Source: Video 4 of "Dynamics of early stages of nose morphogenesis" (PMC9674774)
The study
The author films living chicken embryos by time-lapse microscopy and tracks tissue movement to ask where the tissue that later forms the nose, eyes and mouth comes from, and which mechanical forces act on it.

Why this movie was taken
It covers the flat early embryo (blastodisc) up to the onset of neurulation and supplies data for Fig. 3, which starts at about 20 h of development (late primitive-streak stage). Untreated embryo, removed from the egg and filmed in a flat dish, dorsal view, 4X, white light with a double slit for contrast. There is no stain or fluorescence, so grey levels are only optical contrast. Left: wider view, scale bar 1 mm. Right: magnified view of the presumptive eye area, with no scale of its own. Late frames carry drawn lines and the labels Mouth, Nose and Eye, which mark presumptive territories, not formed organs. Duration 9 h; frame interval not stated; no clock.

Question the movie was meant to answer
Do the presumptive facial territories become visible at this stage, and how does the tissue there move and change shape?

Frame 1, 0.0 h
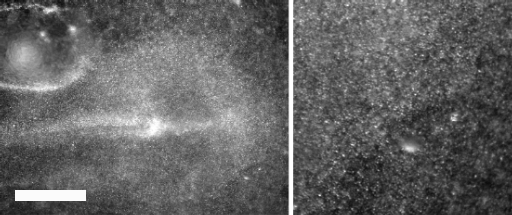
The embryo is still a flat disc in which gastrulation is giving way to formation of the body axis. In chick embryos at this age, epiblast cells enter the primitive streak and leave it beneath the surface as mesoderm and endoderm. Hensen's node, at the streak's front end, lays down axial mesoderm (the head process and notochord) and helps pattern the ectoderm above. The ectoderm ahead of and beside the node will supply neural plate, eye field, placodes and surface ectoderm, so the future face begins as neighbouring patches of one sheet. The experiment follows the texture of this unstained tissue to ask when those patches become visible and how the sheet carries and deforms them.

Here the streak ends in a dense, bright node, and a thinner midline strand continues about 0.8 mm ahead of it. That strand is probably the head process, which would place the embryo just past the full-streak stage and the head toward the strand's far end. No neural folds, head fold or somites are evident. The magnified presumptive eye area shows only fine, fairly even granularity, probably cells and their yolk inclusions, with no border marking an eye, nose or mouth territory. Any prepattern present is not yet expressed as visible tissue shape.

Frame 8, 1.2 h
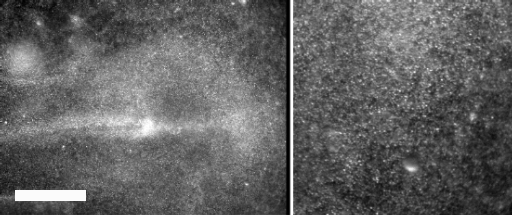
The axis is starting to lengthen at the node while the sheet ahead of it flows headward. Hensen's node lies roughly 100 µm farther toward the tail, and midline tissue at the head end has moved about 45 µm the other way, so this is node regression rather than frame drift. In chick, the regressing node leaves notochord behind it, and convergent extension narrows and lengthens the midline.

The presumptive eye area travels more than it deforms. Its fine granular texture moves together at about 45 µm/h headward, faster away from the midline, and one bright landmark rides with it. A second, more lateral landmark instead moves about 90 µm away from the midline, while the granules around it go headward. The two landmarks end about 1.5 times as far apart, but the granular sheet itself barely stretches, so this probably shows two layers sliding past each other. The granular layer is probably epiblast; the lateral landmark could ride on spreading mesoderm or endoderm beneath it, or be a loose particle. The texture still shows no eye, nose or mouth border, so motion precedes visible territories.

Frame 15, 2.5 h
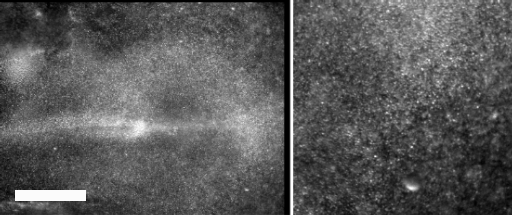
The embryo continues to elongate its axis as Hensen's node retreats. The node has moved about 120 µm farther tailward, while midline tissue at the head end has advanced about 60 µm headward. The two ends therefore move apart in opposite directions, which supports the earlier reading of regression. The midline strand between them lengthens without breaking and grows fainter, probably as axial cells are added and intercalate along a longer distance.

In the presumptive eye area the granular sheet still flows headward at about 45 µm/h, and it now also drifts toward the midline, faster farther out, so its width shrinks by roughly 3% per hour. In labelled chick embryos, anterior epiblast from a broad area gathers toward the head axis from about this stage (PMC9017232), and the sheet here behaves in that way. The lateral landmark does the opposite, moving another 80 µm or so outward through surrounding granules. Its growing distance from the headward landmark, about 1.35 times in this interval, again reports layers sliding rather than a sheet under outward tension. The tissue shows no fold or facial border.

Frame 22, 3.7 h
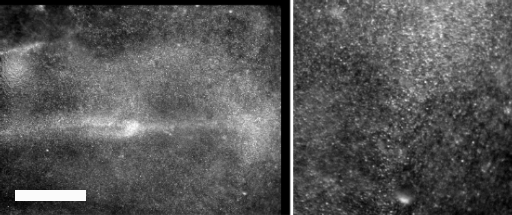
Node regression continues, and the trunk side of the embryo draws away from the future face. Hensen's node has moved about 100 µm farther tailward, and a bright speck beside the streak travels with it. Midline tissue at the head end still edges headward by about 30 µm, so the tissue between them must lengthen. Axial elongation thus involves surrounding tissue as well as the node.

In the presumptive eye area, the granular sheet turns from headward flow toward flow into the midline: its headward speed falls to about 30 µm/h while its inward speed rises to about 23 µm/h, and it narrows by about 4% per hour. The lateral landmark still moves outward, by about 50 µm, but it slows and has stopped by about 3.5 h. It also slips slightly tailward against the granules around it, so it still seems to belong to a different layer from the sheet.

Granular tissue near the head end now stands out more clearly from its darker surroundings. It is probably thickening or gathering as the sheet converges over deeper head mesoderm or endoderm, though changing focus could contribute. This is a gradual tissue contrast, not yet an identifiable facial border.

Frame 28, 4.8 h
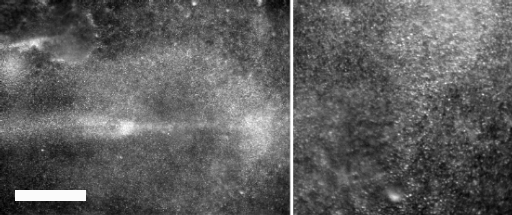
The head end is becoming more distinct while the node keeps retreating. Hensen's node moves about 80 µm tailward while midline tissue at the head end still creeps some 25 µm headward, so the axis between them goes on lengthening.

Granular tissue at the head end now forms a brighter, more compact patch around the midline. Convergence probably helps to build it: in the presumptive eye area the granular sheet now moves toward the midline as fast as it moves headward, about 30 µm/h each way, and faster farther out, so its width shrinks by about 7% per hour. Ectoderm thickening over head mesoderm or endoderm would fit, perhaps preparing the head fold, though no fold is evident.

The lateral landmark no longer moves outward. It slips about 40 µm tailward and only slightly toward the midline, still against the flow of the surrounding sheet; its former partner has left view. Tissue tailward of the landmark turns smoother at about 4.6 h while tissue headward becomes crisper. The sudden onset suggests that a focus change contributed, but the opposite changes mean the two regions now lie at different depths. It is not yet a facial border.

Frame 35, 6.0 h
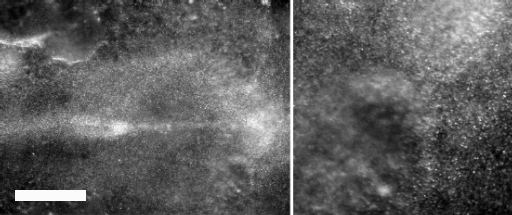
The presumptive eye area is acquiring local relief while the tissue around it converges on the midline and the body axis keeps lengthening. The granular sheet now moves inward at about 50 µm/h, more than twice its headward speed and faster still farther out, so its width shrinks by about 8% per hour. Against this narrowing, a dark patch with a paler band on its midline side persists and strengthens from about 5.6 h. Speckles just headward stay crisp, so a uniform focus change cannot explain it. The tissue is probably bending or changing depth, perhaps as converging ectoderm buckles or deeper layers rearrange.

The smooth–speckled boundary advances headward, as the granular sheet does, while the lateral landmark moves tailward and slightly inward. Such opposed motion along the axis favours layers still sliding past each other. In chick, definitive endoderm displaces yolky hypoblast headward, which could contribute. A faint edge also begins to show at a comparable place across the midline. The patch is a candidate facial territory, but its position alone does not identify it as eye.

Hensen's node retreats about another 100 µm while the head patch advances only slightly, so real elongation continues as local shape emerges.

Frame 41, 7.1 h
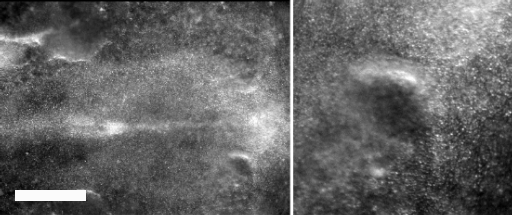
The presumptive eye area is turning a diffuse bend into a defined local fold or pocket. From about 6.4 h the pale band narrows into a sharp crescent arching around the midline-facing and headward rim of the dark patch. The granular sheet keeps converging, narrowing by about 8% per hour, and tissue farther out moves inward faster than tissue near the midline, so tissue is gathering across this region. The lateral landmark, which earlier lagged, now moves inward about as fast as the sheet, although it still slips tailward. The layers may therefore be moving together toward the midline while the ectoderm buckles. Compression, apical constriction or pull from deeper layers could each produce the fold.

A fainter bright edge strengthens at a comparable place across the midline, about 0.5 mm from it, and tissue on that side also moves inward. This suggests paired relief set by the embryo's bilateral pattern rather than a random wrinkle, though the two sides are unequal. The crescent persists while fine granularity comes and goes, so it is not merely a focus effect.

Hensen's node retreats another 80 µm or so, while the head patch stays nearly in place. The fold thus sharpens as the axis lengthens; its identity as eye or nose remains unproven.

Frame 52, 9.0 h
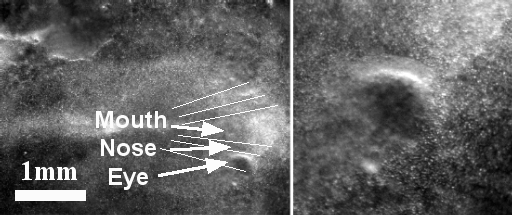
The presumptive eye area is consolidating its bend into a rounder, better-bounded pocket. By 7.8 h the crescent has lengthened and thinned around the midline-facing and headward rim of the dark patch, while the lateral landmark edges tailward and toward the midline. The flanks still converge on the midline from both sides, so tissue is probably still being gathered at this rim, by compression, apical constriction or pull from deeper layers. The fainter edge across the midline persists, stays weaker and shifts slightly inward, and Hensen's node retreats about another 40 µm.

From 7.8 h to the end the tissue image is exactly repeated, so the last view is held and says nothing about whether the embryo slowed. If the nine hours cover only the moving part, real times run about one-sixth longer than my labels, and the speeds are correspondingly lower.

The author's lines assign mouth to the midline, nose beside it and eye to the dark pocket. The pocket supports a visible territory boundary at the eye, but I see no matching fold separating nose from mouth. These remain proposed fates: following this tissue into later stages would be needed to confirm them.

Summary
The embryo lengthens its body axis while the sheet ahead of and beside Hensen's node flows headward, then gathers toward the midline and bends locally. In chick, the regressing node lays down notochord, and intercalating midline cells help extend the axis. Here the node retreats about 0.6 mm by 7.1 h while midline tissue at the head end advances roughly 0.2 mm. In the presumptive eye area the granular sheet, probably epiblast, moves mainly headward at first, about 45 µm/h. Its inward flow then grows to about 50 µm/h, and its narrowing rises from about 1% to 8% per hour. A lateral landmark moves outward against this sheet until about 3.5 h, so it probably lies in another layer; from about 6 h it moves inward with the sheet. The head patch is compact by 4.8 h. A dark patch persists from about 5.6 h, a crescent sharpens along its midline-facing and headward rim from 6.4 h, and a rounded, pocket-like relief is present by 7.8 h. Probably the tissue buckles as it gathers, but apical constriction or pull from deeper layers would fit too. The last view is held from 7.8 h, so frame-based times and speeds are provisional.

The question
The movie answers it partly. One candidate facial territory becomes visible: the presumptive eye area is nearly uniform at 0.0 and 2.5 h, has a dark patch with a paler band at 6.0 h, and a sharp crescent in the 9.0 h frame. The granular sheet there moves headward, then increasingly toward the midline, and narrows as the relief forms. Mouth and nose are assigned only by the author's lines; I see no fold separating them. Without tissue followed into formed organs, even the eye identity stays unproven. The frames show movement and shape change, but they do not measure force.

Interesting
First, convergence of the sheet precedes the relief and is near its strongest when the fold appears. Labelled chick epiblast gathers toward the head axis at 70–110 µm/h at comparable stages (PMC9017232), so this may be normal brain and head-ectoderm assembly that buckles the sheet. I am fairly sure of the convergence and of the landmark sliding against it, unsure of the cause of the fold. Layer-specific labelling with depth imaging, local cuts and myosin inhibition would separate compression, layer sliding and constriction.

Second, the pocket may not be eye. In chick, optic vesicles evaginate later, so this relief could instead be an early head fold, a mesoderm edge or a forming coelomic space. Confidence is low for any one identity. Sections, Rax and Pax6 staining, and dye-marking the rim until organs form would decide.

Third, fainter relief across the midline suggests bilateral patterning, while its inequality could mean left–right asymmetry or merely tilted lighting. I am moderately confident of the pairing, not of biological asymmetry. Several embryos imaged with the slit illumination reversed, plus depth scans, would test this.

